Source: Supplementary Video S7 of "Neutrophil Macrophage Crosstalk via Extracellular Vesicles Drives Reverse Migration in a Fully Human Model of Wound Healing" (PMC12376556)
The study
The authors built a fully human microphysiological model of a wound. A collagen gel holds a hollow lumen lined with human umbilical vein endothelial cells and, beside it, a spheroid of human dermal fibroblasts as the injury site. They use it to ask whether extracellular vesicles (EVs) from macrophages change how primary human neutrophils behave.

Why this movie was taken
It is part of a set comparing neutrophils pre-treated with EVs from M1 (LPS-polarized) or M2 (IL-4/IL-13-polarized) macrophages. Here the treatment is most likely M2 EVs and the injury is sterile: the fibroblasts were serum-starved and the spheroid heat-killed, with no bacteria. The match rests on the file's caption; a similar movie uses M1 EVs. Treated neutrophils were put into the lumen. Single brightfield view, no fluorescent marker; neutrophils are unstained. The printed clock runs from 00:00 to 08:58 h:min over 270 frames (about 2 min apart; the legend says 3 min). Scale bar 50 µm according to the legend.

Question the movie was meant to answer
What do the treated neutrophils do over time in the gel around the sterile injury spheroid, and where do they go?

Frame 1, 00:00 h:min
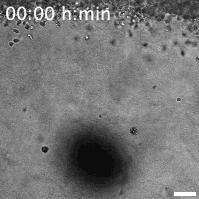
A strip of the endothelium-lined lumen crosses the top of the view, standing in for a blood vessel, and the heat-killed fibroblast spheroid lies in the collagen roughly 200-250 µm away, dense enough to block the light. To reach it, a neutrophil must cross the endothelium and then squeeze through collagen pores by amoeboid, actin-driven crawling, deforming its lobed nucleus. In other systems, dying cells release damage signals such as formyl peptides and ATP, and arriving neutrophils amplify them with LTB4 and CXCL8; with no bacteria here, any guidance should come from the dead cells, the endothelium or the neutrophils themselves. The experiment asks whether EVs, most likely from M2 macrophages, alter how far neutrophils travel, where they go and how long they stay.

Recruitment has already begun as the clock starts. Cells crowd the lumen edge, and a few dozen small bodies, probably neutrophils, sit in the adjacent gel, mostly within about 80 µm of it. Several are elongated, which suggests polarized crawling, and the blurred ones lie at other depths. The gel nearer the spheroid is almost empty. The few round bodies there could be stray fibroblasts, debris or early arrivals; only movement will tell.

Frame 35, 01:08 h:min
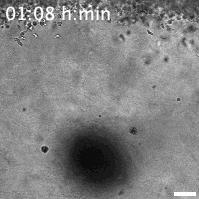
The neutrophils are crawling actively, but they are searching the gel beside the lumen rather than advancing as a front on the dead spheroid. Between frames they change place and shape, from rounded to stretched or ruffled, as expected of amoeboid cells pushing actin-rich fronts through collagen pores. One cell goes roughly 125 µm from the lumen by 00:22, at about 3 µm/min or more. It then appears to turn back, since what is probably the same cell lies clearly nearer the lumen by 00:46. Another ventures out a similar distance and is no longer clear by 01:08, perhaps having changed depth.

Such reversals suggest weak or conflicting guidance, with any damage-signal gradient still shallow or competing with cues at the endothelium. Whether the EVs contribute cannot be judged without untreated cells. The round bodies near the spheroid have not moved, so they are probably stray dead fibroblasts or debris, not early arrivals. No neutrophil has visibly reached the spheroid.

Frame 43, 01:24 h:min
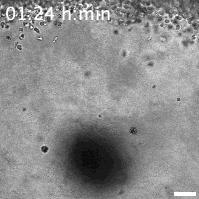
A few neutrophils are venturing deeper into the gel, but each takes its own path and stops and starts, so this is still scouting rather than a coordinated advance. One cell lingers near the lumen until about 01:18, then covers roughly 30 µm toward the spheroid in six minutes (about 5 µm/min). A deeper neighbour looks drawn out into a long shape by 01:18 and short again by 01:24, with little net gain. A blurred body that has held the same place since 00:00 lies directly behind it, so at least part of that length is probably overlap at different depths rather than one cell stretched through a tight pore.

A third cell, blurred by its depth, becomes clear around 01:14 about midway between lumen and spheroid. It then drifts sideways and slightly back, which argues against a strong damage-signal gradient even there. Another cell fades from view, probably by changing depth.

Most cells remain beside the lumen, where more look round, though a focus shift may contribute. The bodies around the spheroid stay fixed, and no neutrophil visibly arrives.

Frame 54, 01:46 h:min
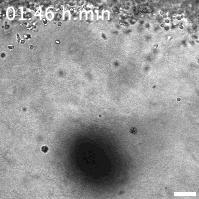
More neutrophils are now making excursions into the gel, but only some hold a direction. One blurred cell, probably crawling at another depth, leaves the lumen side around 01:32 and runs mostly toward the dead spheroid, covering about 65 µm by 01:46 (roughly 4-5 µm/min). This is the steadiest advance so far, although a single run could be either persistent random crawling or a response to damage signals.

A second cell moves about 30 µm deeper by 01:36, elongating on the way, then stalls, shifts sideways and rounds up, as if its leading front collapsed and re-formed. A third wanders with little net gain.

By 01:46 that third cell seems to end a loose file reaching back toward the lumen, but the file is probably accidental. Its middle member is the blurred body that has not moved since 00:00, and the others lie at different depths, so they give no evidence that cells are following one another through opened pores or toward a neutrophil-released attractant such as LTB4. Most cells remain near the lumen, and no neutrophil visibly reaches the spheroid.

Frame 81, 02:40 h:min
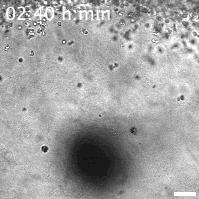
More neutrophils now occupy the middle of the gel, but they are spreading through it rather than converging on the dead spheroid. The crowd beside the lumen has broadened, and the mobile cells of the apparent file at 01:46 have gone separate ways while its blurred middle body stays put, so there is still no sign of cells following one another.

One cell, roughly midway across the gel, stretches out and makes about 35 µm between 02:04 and 02:12 (about 4 µm/min), mostly sideways. It then lingers for nearly half an hour within about 25 µm, still about 100 µm short of the spheroid. The motor clearly works, so the stall probably reflects a lack of directional signal or tight collagen pores.

On the side of the gel away from the spheroid, neutrophils roam near one of the fixed round bodies, and by 02:40 one lies beside it. If that body is a dead fibroblast, the neutrophil may be inspecting it, but a chance meeting or overlap at different depths is possible. No neutrophil visibly reaches the spheroid.

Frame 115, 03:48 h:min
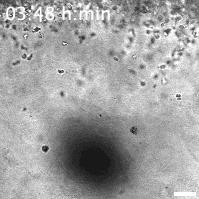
Neutrophils keep spreading through the gel without closing on the dead spheroid. Their scattered zone has widened most on the side that does not face the spheroid, where many now lie 100-150 µm from the lumen. This looks more like many wandering cells, perhaps fed by more crossings at one stretch of endothelium, than chemotaxis up a damage gradient.

The cell that stalled midway is probably the one that drifts roughly 40-50 µm sideways by 03:36 and then partly back, gaining only about 20 µm in depth. Another, deep on the widened side, shifts little from about 03:14. At 03:36 one cell is drawn into a thread about 30 µm long, probably squeezing through a pore or trailing a stuck rear.

The clump at the fixed body noted earlier holds its place for over an hour while its outline changes. This favours sustained contact over a chance pass, though a degrading dead cell would look similar. No neutrophil visibly reaches the spheroid.

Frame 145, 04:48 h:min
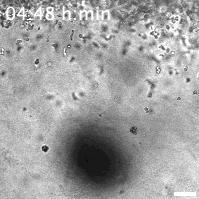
The wandering population has edged closer to the dead spheroid, but its leading cells hover rather than close in. By 04:48 several neutrophils sit about 50-80 µm from the spheroid's blurred margin. Those facing it keep shifting sideways at roughly that distance, which fits dispersal by random crawling with, at most, a weak pull from damage signals.

A loose group of about three to five cells also gathers to one side around 04:08. Its members rearrange and stretch but stay within roughly 30-40 µm through 04:48. They could be sharing a short-range attractant such as LTB4, or be held by local pore structure; the group does not grow into a swarm.

The clump at the fixed body now resolves as a long visit. The neutrophil pressed beside that body since about 02:42 draws out into a roughly 30 µm thread at 03:54-03:58 and has crawled off by 04:02. Its stay of about 75 minutes, ended by active migration, shows that the changing outline came from a live cell rather than from a degrading body. A second cell touches the body only at about 04:06-04:10, and the body then stands alone, not visibly cleared. Prolonged adhesion or a failed attempt at uptake would both fit. No neutrophil visibly reaches the spheroid.

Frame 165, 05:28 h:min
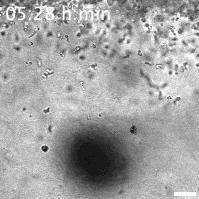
Neutrophils now reach the outskirts of the dead spheroid, arriving singly. On one flank, a cell probably covers about 40 µm between 05:02 and 05:08 (roughly 6 µm/min). By 05:14-05:22 one or two cells lie at the blurred margin there, yet at 05:28 the nearest on that flank sits about 25 µm back. On the lumen-facing side another cell comes up to the margin by 05:24, near a fixed speck, and is still there at 05:28. Cells therefore arrive without accumulating: damage signals may be too weak to hold many, or these are chance encounters, and differing depths leave actual contact unproven.

From the opposite flank, a neutrophil closes on the speckled fixed body by 05:20 and by 05:28 merges with its outline, so it is probably pressed against the body or lies over it.

The loose group persists without recruiting a swarm. Within about four minutes it becomes a curved, branched strand roughly 70 µm long at 05:28, too long for a typical neutrophil. Several cells are probably stretched end to end along a shared collagen track, which makes local following a possibility.

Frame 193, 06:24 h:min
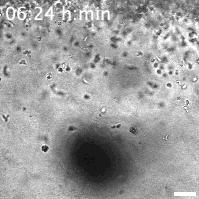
Neutrophils are still foraging individually, but a few now linger at the dead spheroid. The cell that came up to the lumen-facing margin by 05:24 stays there to 06:24, covering the fixed speck from about 05:46 to 06:10 and then lying just lumenward of it. If the speck is a dead-cell fragment, adhesion or uptake could slow the cell; depth differences leave contact unproven. Another shifts along the margin between 06:06 and 06:14, then holds near there.

Both fixed bodies get long inspections. The neutrophil on the speckled body reappears at 05:32 and works around it, keeping within about 30 µm of its centre and returning against it at 05:54 and 06:08, before leaving along the margin by 06:16. Another sits against the spheroid-facing side of the dark body from about 05:54 to 06:20 and is about 25 µm away by 06:24. Neither body is visibly cleared, which fits local adhesion or failed uptake. Farther out on the speckled body's flank, a cell probably moves about 45 µm toward the spheroid from 06:06 to 06:24 (roughly 2-3 µm/min).

The branched strand has broken into separate bodies by 05:32, supporting temporarily aligned cells. More neutrophils occupy the middle gel, but no swarm forms.

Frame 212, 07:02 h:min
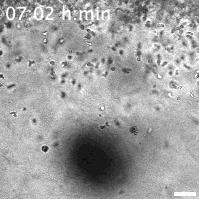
Retention at the dead spheroid is becoming a little clearer, although recruitment stays sparse. Two or three neutrophils occupy the margin facing the lumen for most of this interval, changing shape and spacing within about 40 µm, and another stays just outside, near the fixed speck. They could be slowed by adhesion, by local damage signals or by uptake of debris; no engulfment is visible.

On one flank, probably a single cell follows the margin for about 50 µm, with its fastest stretch between 06:44 and 06:50 (roughly 5 µm/min). It then holds about 25 µm from the dark fixed body until 07:02. On the opposite flank, another cell closes about 50 µm on the speckled fixed body from 06:30, averaging only 1-2 µm/min.

The main population keeps reshuffling in the middle gel, and a sparse zone about 50 µm wide still separates it from the spheroid. The cells that arrived have therefore not drawn in a visible swarm, arguing against strong LTB4-type amplification.

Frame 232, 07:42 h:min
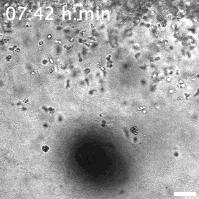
The neutrophils still sample the dead spheroid more than they commit to it, but more are now near its flanks. On the side of the dark fixed body, about six or seven lie in a loose, drawn-out group by 07:42, with one at or near the blurred margin. They arrive and reshuffle separately, so this could be chance accumulation, weak damage signals or short-range exchange such as LTB4; it is not a tight swarm. One neutrophil sits against the dark body's spheroid-facing side from about 07:04 to 07:30, then crawls away by 07:34. This is a second stay of nearly half an hour at that spot, and again the body is not cleared.

On the opposite flank, one cell comes in along the spheroid's side to the margin by 07:14, turns at about 07:18 and retreats about 75 µm by 07:36. Reaching the spheroid's edge is therefore not enough to trap a neutrophil. Yet one or two remain near the lumen-facing margin, and by 07:42 two flank the speckled body, so local adhesion or inspection may retain some. The middle-gel crowd keeps exchanging positions without advancing as a front.

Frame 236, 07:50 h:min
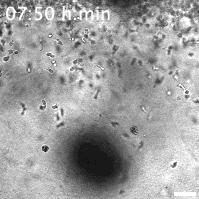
Neutrophils are patrolling the dead spheroid's edge rather than fixing to it. A cell at the lumen-facing margin, probably one of those lingering there, stretches out and slides about 25 µm along the edge, mostly between 07:44 and 07:48 (roughly 5-6 µm/min), while the fixed speck stays behind. It neither enters nor leaves, as expected if adhesion or local damage signals slow departure without halting the actin motor; dense matrix deflecting it is equally possible.

The loose flank group keeps about seven members. They rearrange from rounded to elongated, and several lie closer together next to the margin by 07:50, yet they do not clump, so any LTB4-type exchange is still weak or absent.

Of the two cells flanking the speckled body, one stays while the other moves off about 15-20 µm, another inspection-like visit that leaves the body uncleared. The neutrophil that retreated from the margin by 07:36 is now the lone outlier on that side. It unrounds and crawls about 25 µm deeper alongside the spheroid, neither returning to it nor heading back to the lumen, which is consistent with weak guidance.

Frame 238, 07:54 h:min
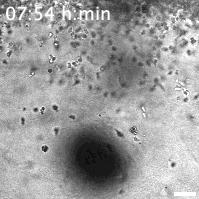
Neutrophils at the dead spheroid's edge are redistributing, and the flank group is loosening rather than building into a swarm. Between 07:50 and 07:54, two of its members part along the margin: one heads about 25 µm toward the lumen-facing side (roughly 6 µm/min), while the other slides about 15 µm down the flank. The outermost member crawls about 25 µm deeper, shortening as it goes. Such divergent paths within one small area argue against a shared LTB4-type source and favour independent crawling, perhaps guided by the dense spheroid edge.

On the opposite side, two margin cells converge and appear as a single stretched body about 25 µm long by 07:54. They could be touching, or merely overlapping at different depths.

The cell that had moved off the speckled body is probably the one that turns back and lies beside it, irregular in outline. The earlier departure was therefore not final, although no uptake is visible. The lone outlying neutrophil stalls and rounds up, as if its front had collapsed.

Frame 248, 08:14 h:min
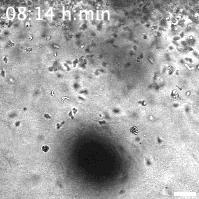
Neutrophils are crossing the once-sparse zone in front of the dead spheroid, though still as individuals and small, short-lived groups. By 08:14 several lie within about 50 µm of its lumen-facing margin, roughly twice as many as before 07:48. Contrast through the gel also changed at 07:48-07:54, so part of that rise may be cells that were already there and simply became visible. A cell there, probably the stretched body from 07:54, has slid about 45 µm along the margin, again skirting the edge.

In the middle gel, about four or five neutrophils gather within roughly 35 µm by 08:08, but only about three remain, more loosely, at 08:14. They may have briefly shared LTB4 or open pores; without further recruitment, this is at most an abortive swarm.

The lone outlier, which had left the margin after 07:18, turns back: it stalls until 08:00, repolarizes and covers about 55 µm toward the spheroid by 08:10 (5-6 µm/min), then slows about 15-25 µm from the margin. A second approach by one cell could mean that a damage signal steers it, but random reorientation is not excluded. Both fixed bodies remain uncleared.

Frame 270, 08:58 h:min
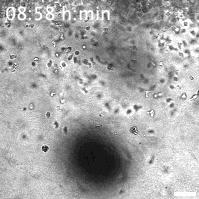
At the movie's end, the neutrophils remain motile searchers: they visit the dead spheroid without massing there. A margin cell stretches to about 25 µm and, probably as the same cell, slides about 50 µm along the lumen-facing edge by 08:44, then turns and goes back about 45 µm along it by 08:58, without entering. Dense matrix or adhesion could hold it to that path.

One or two cells lie beside the speckled body at 08:22-08:36, then move off by 08:50; that body and the dark one remain uncleared. The lone outlier turns away again, retreating about 65 µm by 08:28 (4-5 µm/min), its second approach and departure within about 75 minutes. It moves off sideways from the spheroid rather than toward the lumen, so this could be reverse migration or a persistent random walk.

Stopping also varies from cell to cell: one flank neutrophil hardly shifts for 44 minutes, perhaps pore-trapped or exhausted, while neighbours crawl. About five cells loosely occupy the gel 30-50 µm before the margin, and the middle-gel crowd reshuffles without swarming. This fits weak sterile guidance and little LTB4-type amplification; whether M2 EVs cause it requires the untreated and M1 comparisons.

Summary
The model asks neutrophils to leave an endothelium-lined lumen and crawl through collagen toward a heat-killed fibroblast spheroid. The cells behave as amoeboid searchers: they stretch, stall, round up and reverse, with bursts of about 3-6 µm/min. Unstimulated human neutrophils in collagen average about 5-6 µm/min, and CXCL8 drives about 10 µm/min (PMC4320071), so little here looks strongly stimulated. At 00:00 most lie within about 80 µm of the lumen and the gel near the spheroid holds only fixed bodies. By 02:40 some roam mid-gel, and by 04:48 the leading cells hover 50-80 µm from the spheroid. The first reach its blurred margin at about 05:14-05:24. From then on a few linger or slide along that edge while others retreat, and a loose group of about seven near one flank at 07:50 soon disperses. By 08:58 many neutrophils fill the middle gel and several lie within 50 µm of the lumen-facing margin, but few lie beyond the spheroid. A contrast change at 07:48-07:54 makes counts before and after it hard to compare. Continued exit from the lumen plus largely random crawling could produce this spread; weak damage signals may bias it.

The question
This movie answers the descriptive question partly. The treated neutrophils disperse from the lumen (00:00, 02:40), reach the sterile spheroid's outskirts after about five hours (05:14-05:28), and visit its margin and flanks in small numbers (07:50, 08:58). They remain motile, neither swarm nor visibly enter, and stay most numerous on the lumen side. One cell followed throughout reaches or nears the margin twice (07:14, 08:10) and retreats 65-75 µm each time. The supplement describes M2-EV neutrophils in a companion movie as reaching the sterile site and reverse migrating; this cell fits, but others linger for an hour, and it does not head back to the lumen. In the paper's M1-EV sterile movie fewer cells get near the spheroid, and two that reach its edge after about 07:34 are still there at the end. That is one movie each, with different spheroids. One focal plane cannot prove contact, and the opaque core could hide entry. An EV effect needs untreated cells and replicates, and the M2 sterile assignment itself rests on the caption.

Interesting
Neutrophils repeatedly slide along the spheroid's edge (07:44-07:54, 08:44), and one reverses along it by 08:58. Adhesion, edge-aligned collagen or a dense barrier could steer them. I am moderately sure of the sliding, not of its cause. Collagen reflection imaging, integrin blockade and an inert bead of equal size would separate these.

A branched strand about 70 µm long forms by 05:28 and is separate bodies by 05:32. Cells may have shared a matrix track or followed one another. I have low to moderate confidence, because overlap could mimic a chain. Volumetric imaging of membrane-labelled cells, with or without an LTB4-receptor blocker, would test it.

Single neutrophils stay at fixed bodies for long spells, then leave: about 75 minutes at a small body (02:42-03:58), about 50 minutes circling the speckled body (05:20-06:14), and nearly half an hour twice at the dark one (05:54-06:20, 07:04-07:30). All three bodies persist. In zebrafish wounds, contact with necrotic tissue triggers the LTB4 synthesis behind swarming (PMC7372224); no swarm follows here. If the bodies are dead fibroblasts, they may lack uptake or alarm signals, or be too large. The stays are clear; identity and contact are uncertain. Pre-labelled fibroblasts with a pH-sensitive dye would reveal contact, nibbling or uptake.

